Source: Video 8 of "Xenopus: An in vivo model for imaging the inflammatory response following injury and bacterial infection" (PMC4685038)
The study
The authors wound the fins or tails of living, anaesthetised transgenic Xenopus laevis larvae (stage 46 or older), with or without bacteria, and film and track the innate immune cells.

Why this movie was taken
It is an example for single-cell tracking in a lurp1:GFP/mpeg1:mCherry double transgenic larva. GFP (green) is driven by lurp1, active in most myeloid cells; mCherry (red) by the zebrafish mpeg1 promoter, active mainly in macrophage lineages. Green-only cells are taken as granulocyte (neutrophil)-like; cells with both markers look yellow to orange, and these and red cells are taken as macrophage-like. Grey is transmitted light. A 0.3 mm biopsy punch wound was made in the fin, without added bacteria; it lies at the top right. Single panel; each frame is a flattened projection of 10 confocal planes, one every 2 min, for 144 min starting 10 min after injury. No clock or scale bar is visible in the frames supplied.

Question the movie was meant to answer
How do the green granulocyte-like cells move in the fin after wounding: how far, how fast and in which direction?

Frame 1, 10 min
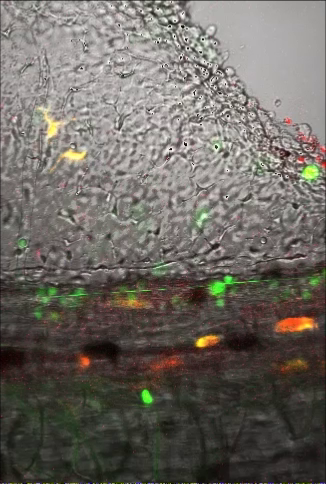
A larval frog tail has just lost a disc of fin, and its innate immune cells are at the start of their response. The fin is two thin epidermal sheets around loose matrix with sparse, branched mesenchymal cells, open ground for crawling leukocytes. It joins the thicker trunk, where muscle, vessels and dark, probably melanophore, pigment patches lie. In other vertebrate wounds, damaged cells release signals such as hydrogen peroxide and ATP; granulocytes usually arrive first, while many macrophages are already resident. The tracking asks how far, how fast and how directly lurp1-only, granulocyte-like cells travel toward such a wound.

At 10 min the epidermis is crowded and rounded along the cut edge, probably contracted and damaged. One rounded, strongly lurp1-positive cell is already at the margin, though a single frame cannot say whether it migrated there. mpeg1-type specks beside it may be macrophage fragments or autofluorescent debris. Only a few faint lurp1 cells lie within the fin; most are rounded and clustered along the fin base, a possible source of recruits. The thin lurp1-channel line there could be a fibre or cells smeared by blood flow. Two double-positive cells far from the wound extend branches, as resident macrophages do; others in the trunk are compact or elongated.

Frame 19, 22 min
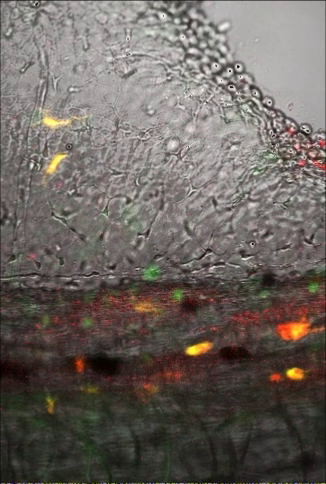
Most lurp1-only cells along the fin base are probably travelling in blood rather than crawling toward the wound. The rounded cells there change number and position too much between frames to follow, and the isolated cell deep in the trunk was gone within 2 min. The bright line also vanished, and similar lines came back briefly, so I now favour flowing cells smeared by the scan over a fibre. Sampling every 2 min cannot track such cells, and none is seen entering the fin. One broad, faint lurp1 patch at the fin–trunk boundary persists and moves only with the tissue around it, so it lies outside the flow.

The wounded tissue itself is moving: the cut edge shifts by about two-thirds of a cell width while the trunk moves away from it, probably as the cut fin recoils and the larva settles. The lurp1-positive cell at the wound leaves view at the same rate as this margin, so it need not be crawling. The two branched macrophages do remodel: one stretches into a spindle, the other shortens and shifts nearly a cell width away from the cut, which suggests local probing, not recruitment. In the trunk, one macrophage extends processes. The fin's faint lurp1 signals fade, perhaps partly through focus drift.

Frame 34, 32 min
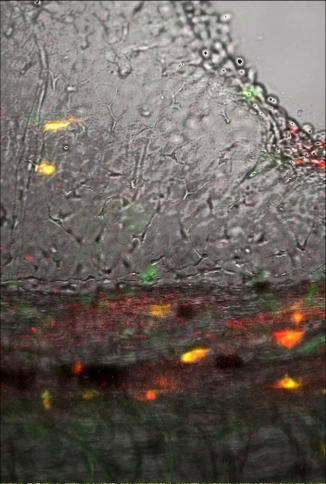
A lurp1-positive cell, probably granulocyte-like, now becomes visible at the wound edge, though its arrival is not seen. The faint lurp1 signal just inside the margin brightens into a patch among the rounded epidermal cells by 32 min. Its outward shift matches that of the margin, which is still moving outward, and the focus also changed, so neither crawling nor recruitment is shown. Faint lurp1-positive spindles stand out in the matrix nearby; they could be granulocytes squeezing between fibres or weakly fluorescent mesenchymal cells.

Along the fin base, several lurp1 cells appear together at 30 min and are gone by 32 min, again as expected for blood flow. The faint patch at the boundary still moves only with its tissue.

Macrophages keep remodelling without travelling far. In the fin, the lower one rounds up, while the upper keeps a thin process toward the wound side. In the trunk, a large one sends a thick arm finward that ends as a nearly separate bulb, either a process thinning at its neck or a second cell moving off.

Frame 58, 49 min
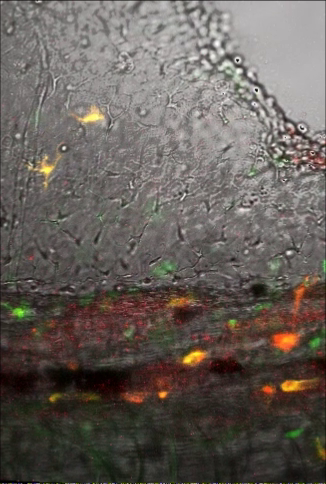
The skin now appears to slide toward the wound. Three broad, faint lurp1 patches, two near the fin base and one deeper in the fin, drift together toward the wound side by most of a cell width between 32 and 49 min, while the pigment patch and the mesenchyme far from the cut barely move. Their shared smooth course fits weakly fluorescent cells carried by a sheet, probably epidermis, better than separate crawling granulocytes. In zebrafish larvae, basal epidermal cells migrate toward a cut within minutes (PMC7721437). The small, bright lurp1 cells that appear in the trunk at 49 min are probably still in blood.

At the margin, the lurp1 cell itself crawls: from about 40 min it stretches along the cut, and its main mass moves about one cell width away from the trunk past epidermal cells that stay put. The nearby spindles do not move, which suggests mesenchymal cells rather than migrating granulocytes.

The upper fin macrophage travels, its body following the process it held toward the wound and leaving a tail; the lower one only branches. In the trunk, the finward arm lengthens and branches at the fin base while its neck thins, increasingly like a second cell departing. Deeper, a more mCherry-rich cell separates from a double-positive neighbour; their different marker ratios argue against division.

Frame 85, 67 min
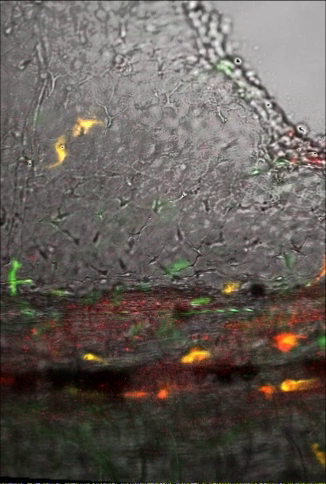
Cells are now clearly entering the fin from its base, and both lineages take part. A bright lurp1-only cell left view along the trunk by 57 min; one like it, perhaps the same cell, appears at the fin base at 61 min and by 67 min sends a long arm into the fin. Such branching means active crawling in matrix, though far from the wound. The faint lurp1 patches keep sliding woundward together, now more slowly, as expected if one skin sheet carries them. Brief streaks in the trunk, one a row of dashes, again fit blood flow.

The trunk macrophage's finward arm was indeed a second cell: its neck disappears and it moves into the fin and nearly out of view, while its neighbour stays. Another double-positive cell crawls steadily along the fin base toward the wound side. In the fin, the upper macrophage stalls and the lower one's body follows a process until they almost touch, perhaps by contact-seeking or chance.

At the margin, the lurp1 patch becomes compact and stops after its move along the cut, suggesting a granulocyte staying there.

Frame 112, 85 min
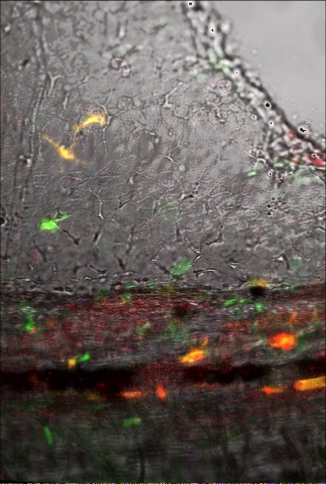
One lurp1-only, granulocyte-like cell now shows directed crawling through the fin matrix. It first anchors at the fin base with long branches, pulls its rear free by 76 min while curling into a hook, then stretches toward the wound side. Its body gathers at that front and the trailing end retracts, leaving it compact by 85 min, several body widths into the fin with a new process still pointing woundward. Actin protrusion and rear contraction probably drive this, and the direction fits a wound cue, though one path cannot prove chemotaxis.

The skin has nearly stopped sliding: the faint lurp1 patches move only a small fraction of a cell width, so this cell's path is its own crawling and not tissue motion. The margin patch stays in place and gains no clear company.

The double-positive cell crawls along the fin base until it reaches the pigment patch, where it slows. The two fin macrophages remodel and their gap reopens, so any contact was brief. In the trunk, a lurp1-only cell lingers beside a macrophage, unlike the streaking and flickering cells that still suggest flow.

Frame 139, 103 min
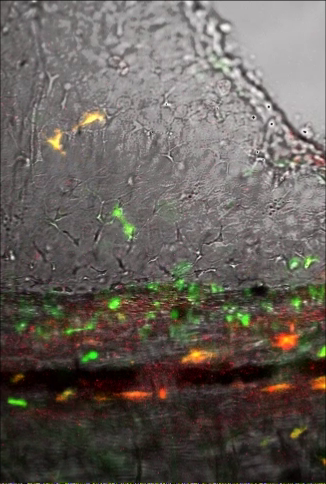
Recruitment along the fin base now steps up. From about 94 min many rounded lurp1-only cells crowd the vessel-rich boundary, and unlike the earlier flickering cells, some stay recognisable between frames. Slowed flow or adhesion to vessel walls would probably explain this; the fin stays equally sharp as they appear, so focus alone is an unlikely cause. On the wound side, a lurp1 spindle appears at the boundary at 97 min and moves outward into the fin by 103 min. A second bright cell now overlies one of the faint lurp1 patches there.

The leading granulocyte-like cell crawls woundward until about 94 min, almost in a straight line, then turns. A lobe extends back toward the trunk, the body follows it, and by 103 min the cell is a dumbbell. It still gains ground along the tail but slips trunkward, so it comes hardly any nearer the cut. "Directed" was only a phase; the wound cue there may be weak or compete with others.

The double-positive cell vanishes at the pigment patch, perhaps behind it or out of focus. The fin macrophages remodel in place, and the margin gains no clear recruits.

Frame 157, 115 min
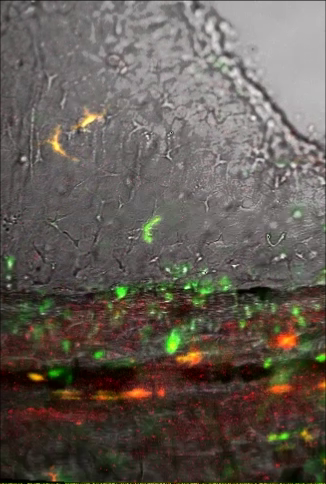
Granulocyte-like cells now leave the fin base on the wound side, and the one I described as slipping trunkward repolarises. That cell draws in its outer lobe by 105 min, spreads along the tail axis with processes at both ends until about 111 min, then stretches obliquely woundward and ends as a curved spindle. Competing protrusions resolving into one new front would explain this; a recovered wound cue or an obstacle in the matrix could tip the balance.

On the wound side, a lurp1-only cell crawls steadily outward and leaves view after 113 min. A fainter, rounded one shows farther out at 115 min, when the focal plane shifts, so it may have been there already. Far from the cut, a lurp1 cell appears where a straight, double-walled strand joins the fin base. Small refractile cells appear at different points along this strand, so it is probably a capillary, and that cell may still be in blood rather than in the matrix. One bright cell reaches the boundary by 107 min and stays, as if adhering there.

Large lurp1 cells at 113 and 115 min, and an mCherry-rich one at 109 min, flash through the trunk, probably in blood. The lower fin macrophage extends a long process without relocating; the margin patch remains alone.

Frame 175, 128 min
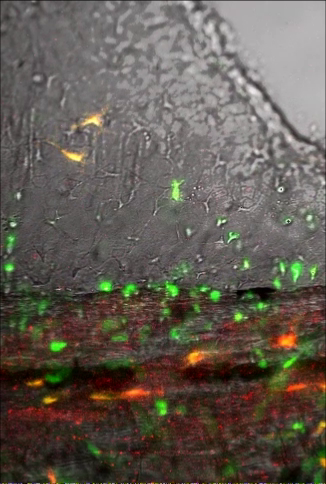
Granulocyte-like cells now leave the fin base as a loose stream on the wound side. Several irregular lurp1-only cells move outward, most also gaining ground toward the cut, and from 126 min a brighter group enters the fin beyond the pigment patch. Rounded, highly refractile cells with weak lurp1 signal advance farther out at a similar pace; they may be granulocytes partly out of focus. The shared direction fits a wound cue. Far from the cut, lurp1 cells stack in single file along the capillary-like strand and shift outward as a column, so they are probably inside it and do not yet show exit from vessels there.

The leading cell keeps its new course. It branches at 120–122 min, stretches woundward, then gathers its body forward, ending well ahead of its 115 min position: a second sustained phase of progress, not just reorientation. Others stay rounded along the base, probably still adhering.

The lower fin macrophage now does relocate, its body sliding into the long process while a thin tail trails. The margin patch fades, but focus shifts there, so departure is unproven.

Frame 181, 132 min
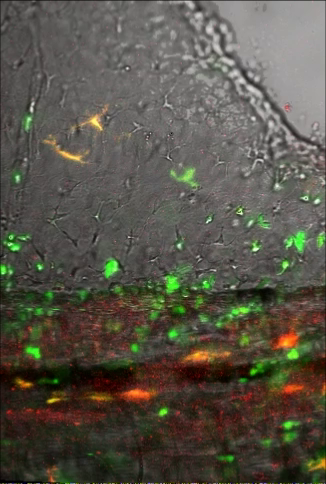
Granulocyte-like cells keep streaming outward and toward the cut, with clear front–rear polarity. One lurp1-only cell beside the pigment patch leaves the fin base and by 132 min is a rounded body trailing a thin curved tail toward the trunk, as if its rear is detaching last. The brighter group ahead advances in both steps, and another cell moves off the base farther from the wound. The focal plane shifts strongly at 132 min, so the larger steps there are poor speed estimates. Several refractile cells now show clear lurp1 signal, which supports their being granulocytes.

The leading cell splits into three arms at 130 min, then shifts its body woundward while staying branched, so it still explores as it advances. Far from the cut, lurp1 cells line up along the capillary-like strand, as cells inside a narrow vessel would, while others now lie in the matrix beside its lower end, perhaps having left it or the fin base.

Two rounded base cells vanish by 130 min, so "probably still adhering" was too broad; some were probably in blood. The lower fin macrophage stretches thin without clearly travelling.

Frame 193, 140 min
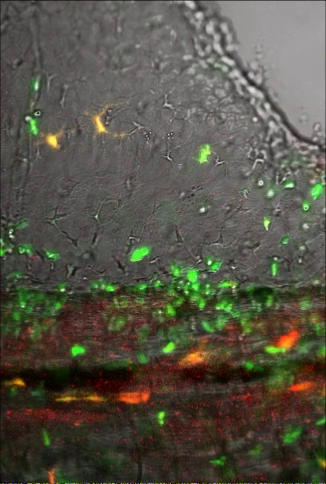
Granulocyte-like cells now gather at one stretch of the fin base while those already out crawl steadily on. Beside the pigment patch, on the side away from the wound, lurp1-only cells build into a cluster from 134 to 138 min that loosens into the matrix by 140 min. It probably marks a favoured exit site from vessels, or cells drawing each other in, as neutrophil swarms do through leukotriene B4 elsewhere (PMC7372224).

The leading cell loses its three arms and advances compactly in every step outward and toward the cut, so exploration has resolved into one front. The bright group moves nearly twice as far in the same 8 min, and several refractile cells also move faster, nearing the damaged epidermis. A base cell forks at 134 min, then follows woundward. Far from the cut, one cell catches another on the capillary-like strand and one continues outward, probably within the vessel.

In the trunk, one lurp1-only cell shifts toward the wound side over successive frames, too slowly for free flow. The lower fin macrophage does relocate, contracting into its end away from the wound.

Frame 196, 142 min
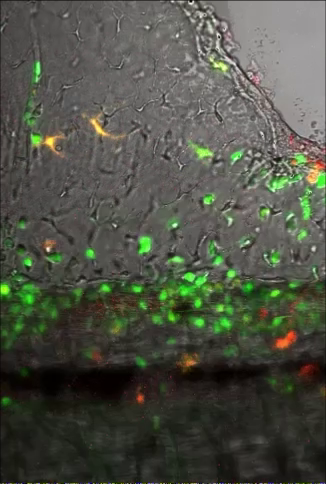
A sizeable granulocyte population now occupies the wound-side fin, and some have gathered just inside the damaged epidermis, where lurp1-only cells sit in a cluster beside cells carrying mCherry. The plane jumped strongly between these frames, so most of this crowd was probably already there but out of focus; it is not a two-minute influx, and speeds over this step are unreliable. Several cells that looked mostly refractile now carry strong lurp1 signal, strengthening their reading as granulocytes.

The margin patch is bright again near its old place, so it probably faded through focus rather than departure. It now looks partly yellow, making "granulocyte" less certain: it may be macrophage-like or hold autofluorescent debris.

The leading cell barely gains ground and trails a thin process away from the wound, so its steady advance has paused. Far from the cut, the strand now shows lurp1 cells filling the space between two parallel walls, which strengthens its reading as a capillary. One lurp1-only cell sits just outside it against the lower macrophage, probably having left the vessel. The fin macrophages hold position. Along the base, many rounded lurp1 cells remain, a reserve probably still in or near vessels.

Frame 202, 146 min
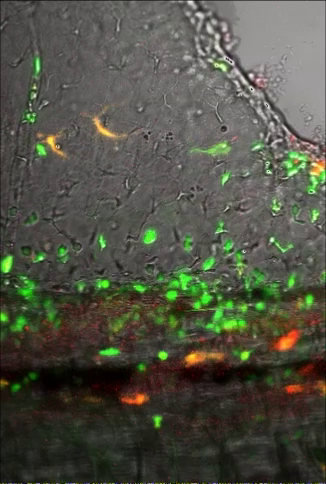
Granulocyte-like cells keep travelling outward and toward the cut, and the leading cell's pause was brief. Its body barely moves until 144 min, then pushes woundward by 146 min and draws out a long tail behind it, as if the front protrudes faster than the rear lets go. Two lurp1-only cells ahead of and below it advance in both steps, and one comes up against the damaged epidermis, where the cluster persists beside mCherry-rich cells. Another bends into a V near the fin base, probably squeezing round matrix or mesenchymal cells.

The base still feeds the fin: its cluster tightens at 144 min, and by 146 min a cell lies just outside it. Far from the cut, the lurp1-only cell beside the capillary-like strand moves farther from it and slips trunkward past the lower macrophage, so it now crawls freely in matrix. Others stay packed along the tube.

Trunk cells sharpen at 144 min through a focus shift. Several lurp1 cells there remain recognisable at 146 min while changing shape, suggesting crawling or adhesion rather than free flow.

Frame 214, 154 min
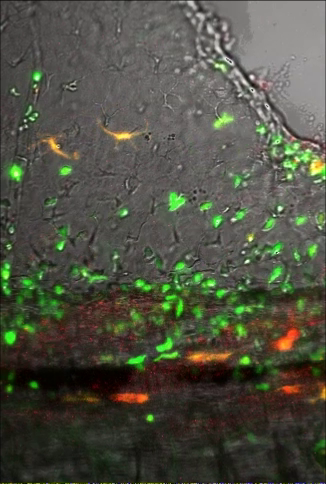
Granulocyte-like cells end the movie still advancing outward and toward the cut, and those nearest now reach the damaged epidermis. The leading cell pulls in its long tail by 149–150 min and moves compactly closer to the edge, so its rear has caught up. A large lurp1-only cell behind it keeps a steady pace while its front forks and reforms, and the clump at the margin extends along the epidermis. A small, yellowish cell travels with the stream, either macrophage-like or a granulocyte carrying autofluorescent debris.

The fastest tracked cell here is far from the cut, heading mainly outward along the capillary-like strand, in or beside it, and covering roughly twice the large cell's distance. Speed therefore does not simply follow proximity to the wound; a vessel may offer an easier path than matrix. Higher up, rounded cells bunch on the vessel and bulge past its outline, perhaps on their way out. The cell that slipped trunkward also turns toward the wound side.

The upper fin macrophage shifts its body about one cell width toward the wound side along a process. In the trunk, several lurp1-only cells flatten close together, strengthening adhesion or crawling over free flow.

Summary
The wounded fin draws innate immune cells from vessel-rich tissue at its base, across loose matrix, to the cut epidermis. Until about 60 min, few lurp1-only, granulocyte-like cells occupy the fin; flickering cells and streaks along the base are probably in blood. The tissue itself moves first: the cut edge and trunk shift apart until about 35 min, and faint lurp1 patches, probably in the skin, slide woundward together until about 70 min. One bright cell enters by 67 min, crawls woundward until about 94 min, slips trunkward with almost no gain on the cut, then repolarises by 115 min and approaches the damaged edge by 154 min. Its advance alternates between stretching, branching and pulling in its rear.

From about 94 min, rounded granulocyte-like cells crowd the base, probably slowed or adhering to vessels. They leave on the wound side by 115 min and stream outward and woundward by 128 min. By 154 min they populate the fin and cluster at the margin, although focus shifts at 132 and 142 min exaggerate how suddenly they appear. Double-positive macrophages mostly remodel and make short moves, though one leaves the trunk for the fin by 67 min.

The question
The movie answers partly. Direction is clearest. From about 115 min, leaving out the two focus jumps, 96% of 113 two-minute steps in the wound-side half of the fin point toward the wound, against 78% of 125, with weaker alignment, in the half far from it. Distance varies from almost none to most of the way across the fin. The leading cell covers about six body lengths between 115 and 154 min and about five and a half between 62 and 92 min, in both phases along nearly straight paths. If the cut edge keeps the punch's 0.15 mm radius, these are about 3.5–4 µm/min net, and the fastest cell at the end moves about 12 µm/min; these are rough estimates without a scale bar. Pauses and turns make speed uneven. Early shifts must be corrected for moving tissue, projection hides depth, and blood-borne cells cannot be tracked at 2 min intervals.

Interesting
Granulocyte-like cells gather at one stretch of fin base beside the pigment patch (134–138 min) before dispersing. This could be a preferred vessel exit, or cells attracting one another. The cluster is clear; its cause is uncertain. A vessel reporter with faster imaging, plus blocking leukotriene B4 signalling, would help separate these.

Far from the cut, lurp1 cells fill a strand with two parallel walls, and the fastest cell at the end moves along it. It is probably a capillary, like the granulocyte-filled capillaries outlined in another movie of this study, and one cell moves off it into the matrix by 142 min. Vessels may therefore deliver granulocytes into the fin well away from the wound. I am moderately sure; a vessel reporter would show which cells are inside.

Two fin macrophages stay away from the wound while granulocyte-like cells pass, even when one is touched. The lower keeps to its region; the upper moves three to four cell widths toward the wound side in bouts near 35–50 and 140–154 min. They may be residents that survey locally with a weak woundward bias. Their slow net progress is clear; their role is a guess. Photoconversion and longer tracking, with unwounded controls, would test whether the wound changes their behaviour.

